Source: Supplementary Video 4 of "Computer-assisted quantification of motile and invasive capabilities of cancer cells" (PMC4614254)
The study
The authors combine cell culture assays, automated microscopy and image analysis software to measure how cells of medulloblastoma, a childhood brain tumour, behave on flat surfaces and inside 3D collagen, with and without growth factors and inhibitors.

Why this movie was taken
It is a live recording of the microbead assay. Human medulloblastoma UW228 cells expressing lifeact-EGFP, which labels F-actin, were grown as a layer on a Cytodex microcarrier bead, embedded in bovine collagen I and given 20 ng/ml hepatocyte growth factor (HGF). Companion movies show unstimulated cells and another cell line. Single panel, EGFP fluorescence in inverted greyscale (darker means more signal), widefield fluorescence microscope, 20x objective, one frame every 30 min for 18 h. The clock is printed at lower right beside a 50 µm scale bar.

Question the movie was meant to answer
How do the bead-coating cells behave in the surrounding collagen over 18 h with HGF, including their position, shape and any movement?

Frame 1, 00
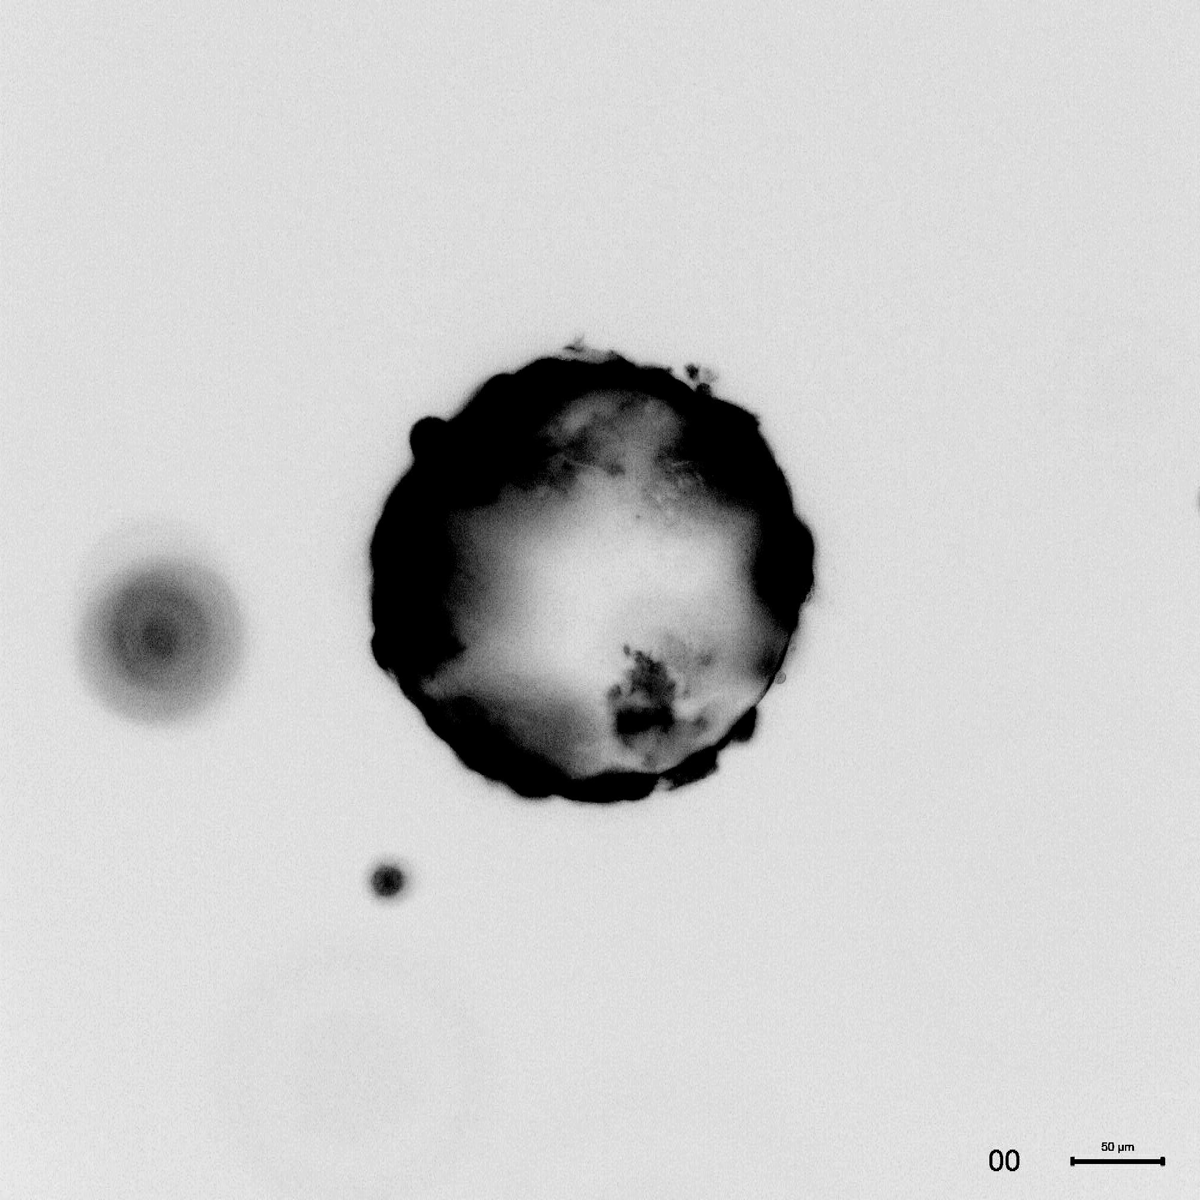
UW228 medulloblastoma cells coat a Cytodex microcarrier here, held by integrin-type adhesion to the bead and to each other, with a collagen I gel surrounding them. To leave, a cell must extend actin-driven protrusions, grip the fibres, pull with actomyosin, and squeeze through or digest the matrix. HGF is known to activate the receptor c-Met, which in many tumour cells loosens cell contacts and drives Rac- and PI3K-dependent protrusion (PMC5447954); UW228 cells carry abundant c-Met and respond to HGF within minutes (PMC4302160). The movie tests whether this pushes these cells off the bead over 18 h. Lifeact-EGFP reports F-actin, so it should reveal both cell bodies and actin-rich protrusions.

At the start, the cells remain a bead-bound coat. They form a nearly continuous, scalloped rim around a sphere roughly 230 µm across, dense partly because the light path runs through many cells edge-on, so individual cells cannot be separated. The coat seems uneven: a ragged, actin-rich patch sits on the bead face, while other parts look sparse, although cells there may simply be out of focus. One rounded cell bulges from the rim, and a few small ruffled or fragmentary projections touch the gel, but no elongated cell has entered it from the bead. The round, blurred bodies nearby, and one just cut off at the margin of the field, are probably detached cells or clusters at other depths that were in the gel from the outset; a single frame cannot show whether any of them is motile.

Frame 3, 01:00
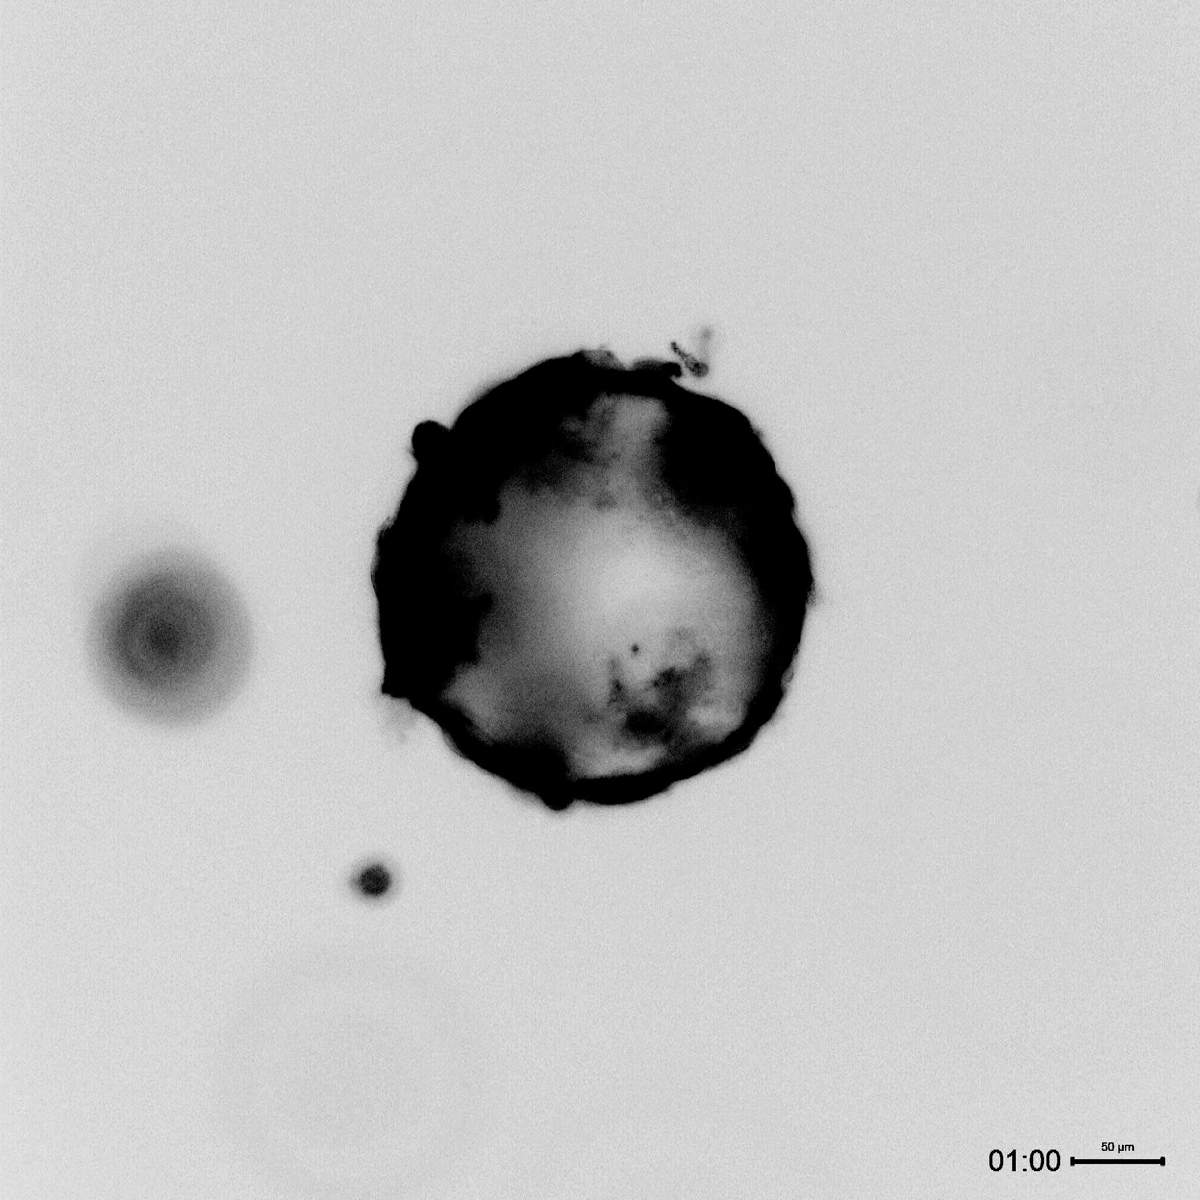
The UW228 cells are rearranging on the bead rather than leaving it, which fits an early phase in which they remodel actin and test the matrix before committing to it. Along the lower rim, the lumps and loose flap seen at the start have merged into a smoother, continuous band, probably because rounded cells flattened and spread against the bead or their neighbours. The pale centre of the bead face shrinks by about a third as actin signal builds inward from the coat, so cells are probably spreading over sparse areas, although a change of focus could contribute. The ragged patch on the bead face has meanwhile become looser and paler, through spreading, retraction or that same focus change.

At the coat's edge, a pointed corner has formed on the lower left, with a faint, blurred wisp reaching into the gel beside it by one hour. The fragmentary material at the top now looks like a short, branched projection about 15–20 µm long. Both could be exploratory protrusions gripping collagen, but the top one could still be shed cell material. The rounded cell at the upper left remains in place. No cell body has left the bead, so any HGF effect on invasion is not yet evident.

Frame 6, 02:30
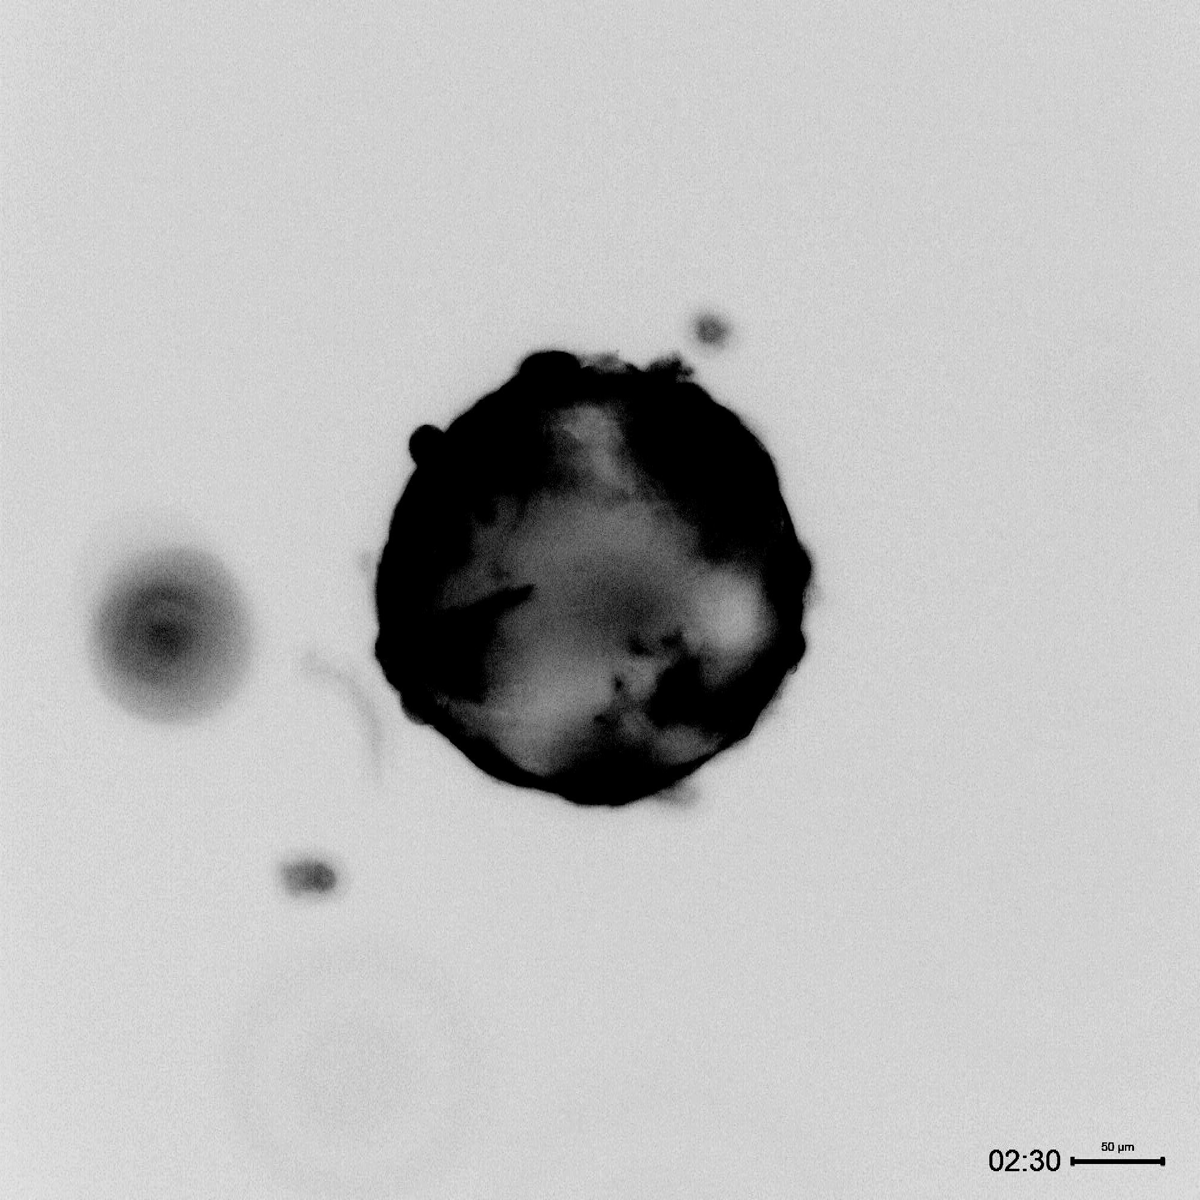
UW228 cells are now crawling actively, mostly over the bead, with some activity beginning in the gel. On the bead face, a cell on the left pushes out a tapered process that had formed by 02:00 and sharpens by 02:30, while the opposite patch darkens and joins the rim. The palest area now covers only about a tenth of the face, down from about a third at one hour. This suggests actin-driven spreading into sparse areas, although focus may contribute. A new rounded bulge at the top could be a cell losing adhesion or preparing to divide.

In the gel, the small body below the bead has elongated and moved about 35 µm in 90 minutes while its neighbours stayed put. It is therefore probably a motile cell gripping collagen, one whose origin is unknown because it was outside the bead from the start. The top "projection" has resolved into a separate rounded body, either a small cell or shed material. The lower-left wisp is now a faint arc standing clear of the rim, and a second faint wisp appears at the lower-right rim; both may be thin cells or protrusions out of focus. HGF could promote this motility, but this movie alone cannot show that.

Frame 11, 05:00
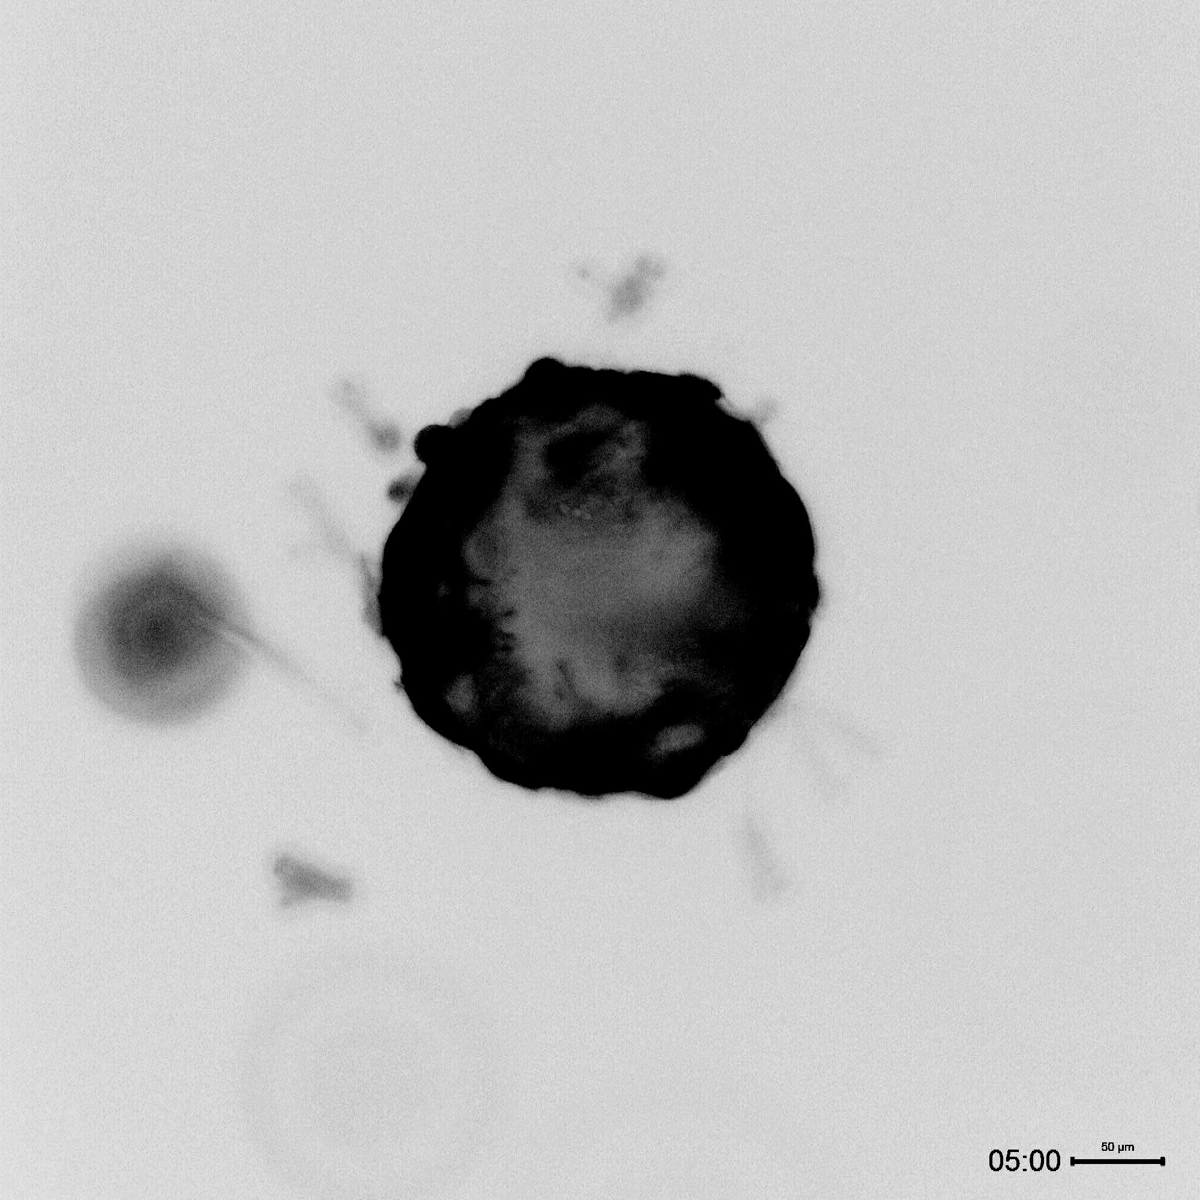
UW228 cells have begun entering the collagen, after hours spent mostly rearranging on the bead. The clearest case is at the lower right, where a faint wisp at the rim lengthens, forks by 04:00 and stands clear as a spindle by 04:30. This is probably a cell that pulled its rear off the coat, though an out-of-focus link could remain. Another elongated cell lies off the upper left by 05:00, and faint branched processes reach outward on both sides. The thin, tipped projections at the left rim come and go, suggesting that cells probe the fibres before committing.

The body above the bead elongates, travels about 50 µm and branches, so it is a motile cell; shed material now looks unlikely. The cell below rounds, then forks with little net movement: protrusion without traction-driven advance. Near the blurred sphere, the earlier arc gives way to a compact body, then a process over 100 µm long. On the bead, the tapered process retracts. Such spindle shapes fit mesenchymal invasion, but HGF's role needs the unstimulated control.

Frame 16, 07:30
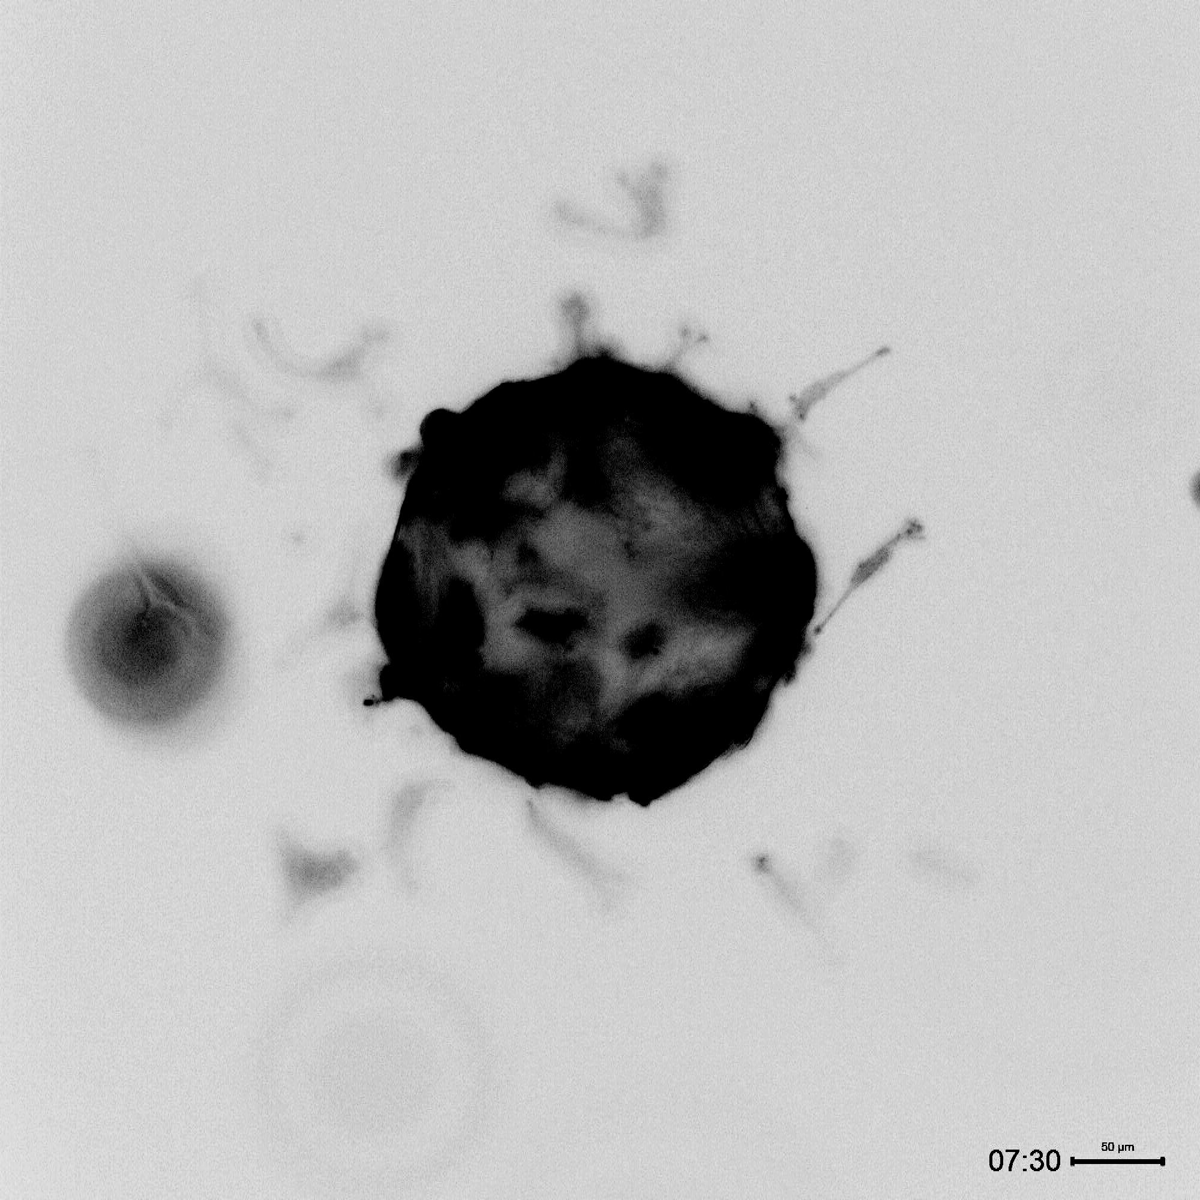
UW228 cells are now leaving the bead in several directions, and two in sharp focus show how. On the right, a cell puts out a small tuft at 05:30 that becomes a branched, bulb-tipped protrusion by 06:00. One branch then dominates. Dense actin clumps gather at its base just off the rim by 06:30, merge into one mass by 07:00 and stretch into an elongated body by 07:30, leaving an 80 µm spindle whose thin tail still reaches the rim. At the upper right, several fingers likewise give way to one spindle that has all but separated. The order suggests that cells sample fibres, stabilise the best-anchored protrusion, then pull the body forward by actomyosin contraction and release the rear; adhesions and the nucleus are not labelled.

New protrusions at the top and elongated cells below the bead show more cells joining. The coat nevertheless remains largely continuous, and the pale area on the bead face has almost closed. The upper cell advances about 45 µm farther, but the lower-left cell still reshapes with little progress. The cell overlying the blurred sphere withdraws its long process and extends the opposite way, so polarity remains reversible.

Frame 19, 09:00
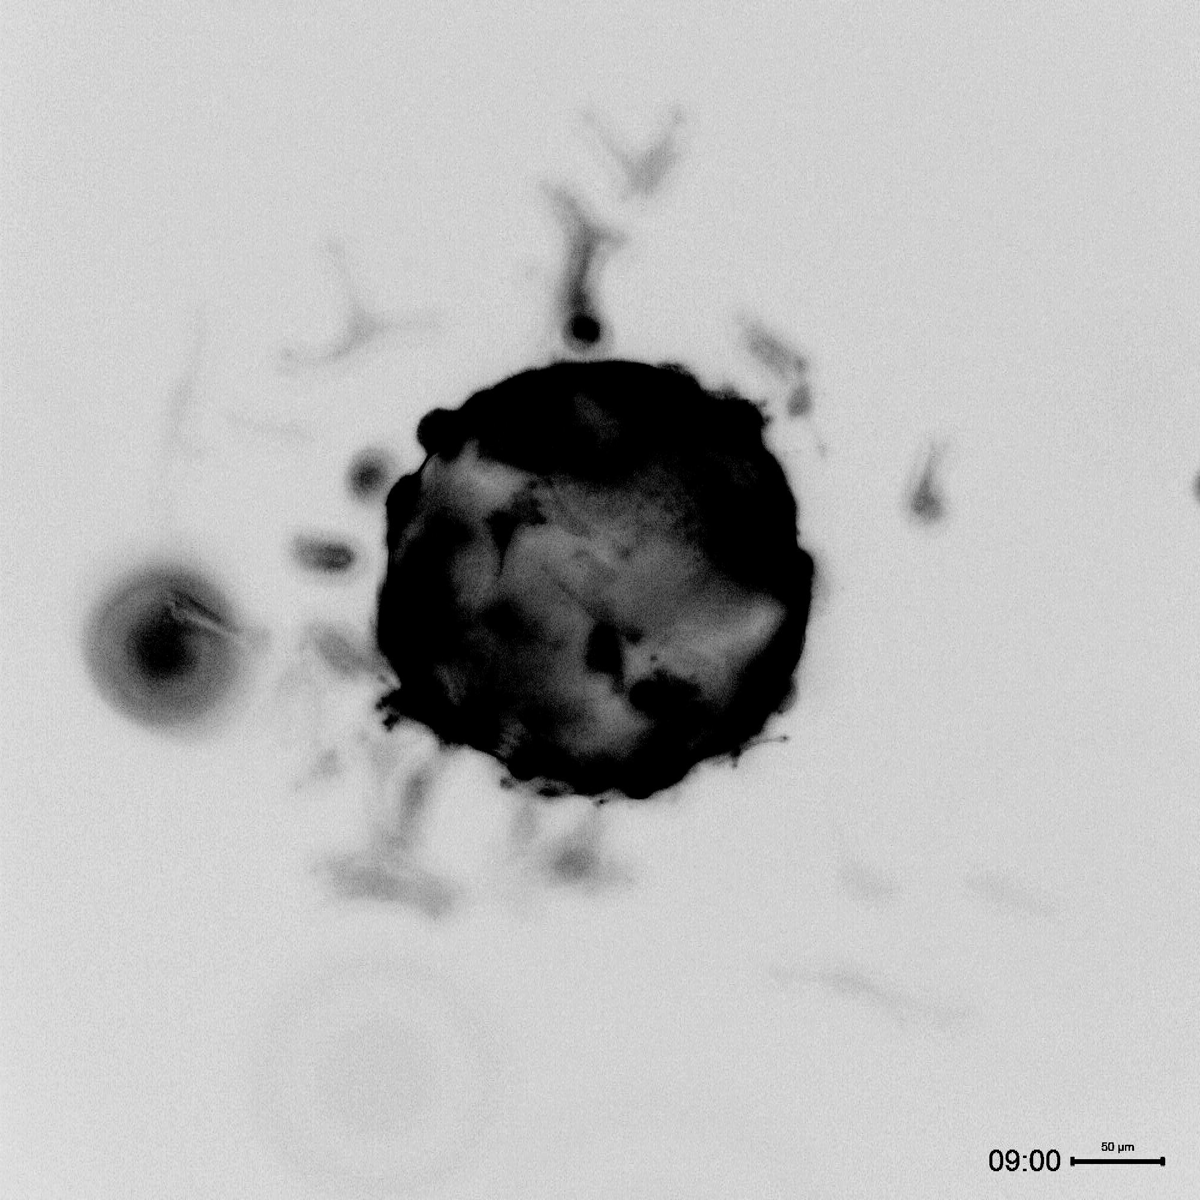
The UW228 cells are now leaving as whole bodies from several places. At the top of the bead, the protrusion seen earlier holds and lengthens while a dense, round mass appears at its base by 08:00, clears the rim by 08:30 and then pauses as the front forks, about 75 µm ahead. The mass could be the bulky rear of this cell, dragged by its anchored front, or a separate rounded cell pressed against a spindle; without a nuclear label the frames do not yet decide. Just beside it, a forked protrusion becomes a long branched cell by 08:00 and a free, star-shaped one by 08:30, which moves toward the upper right.

The right-hand cell completes its departure: its tail leaves the rim between 08:00 and 08:30, and it shortens into a compact body with one forward process, as expected when rear adhesions release and contraction draws the cell in. The upper-right spindle instead folds along the coat and rounds up, so separating from the rim does not guarantee advance.

Two compact bodies now lie off the left rim; one stretched outward before separating and rounding, so some cells depart without keeping a long spindle. Beneath the bead, several blurred elongated cells crowd the gel, yet the coat remains largely continuous.

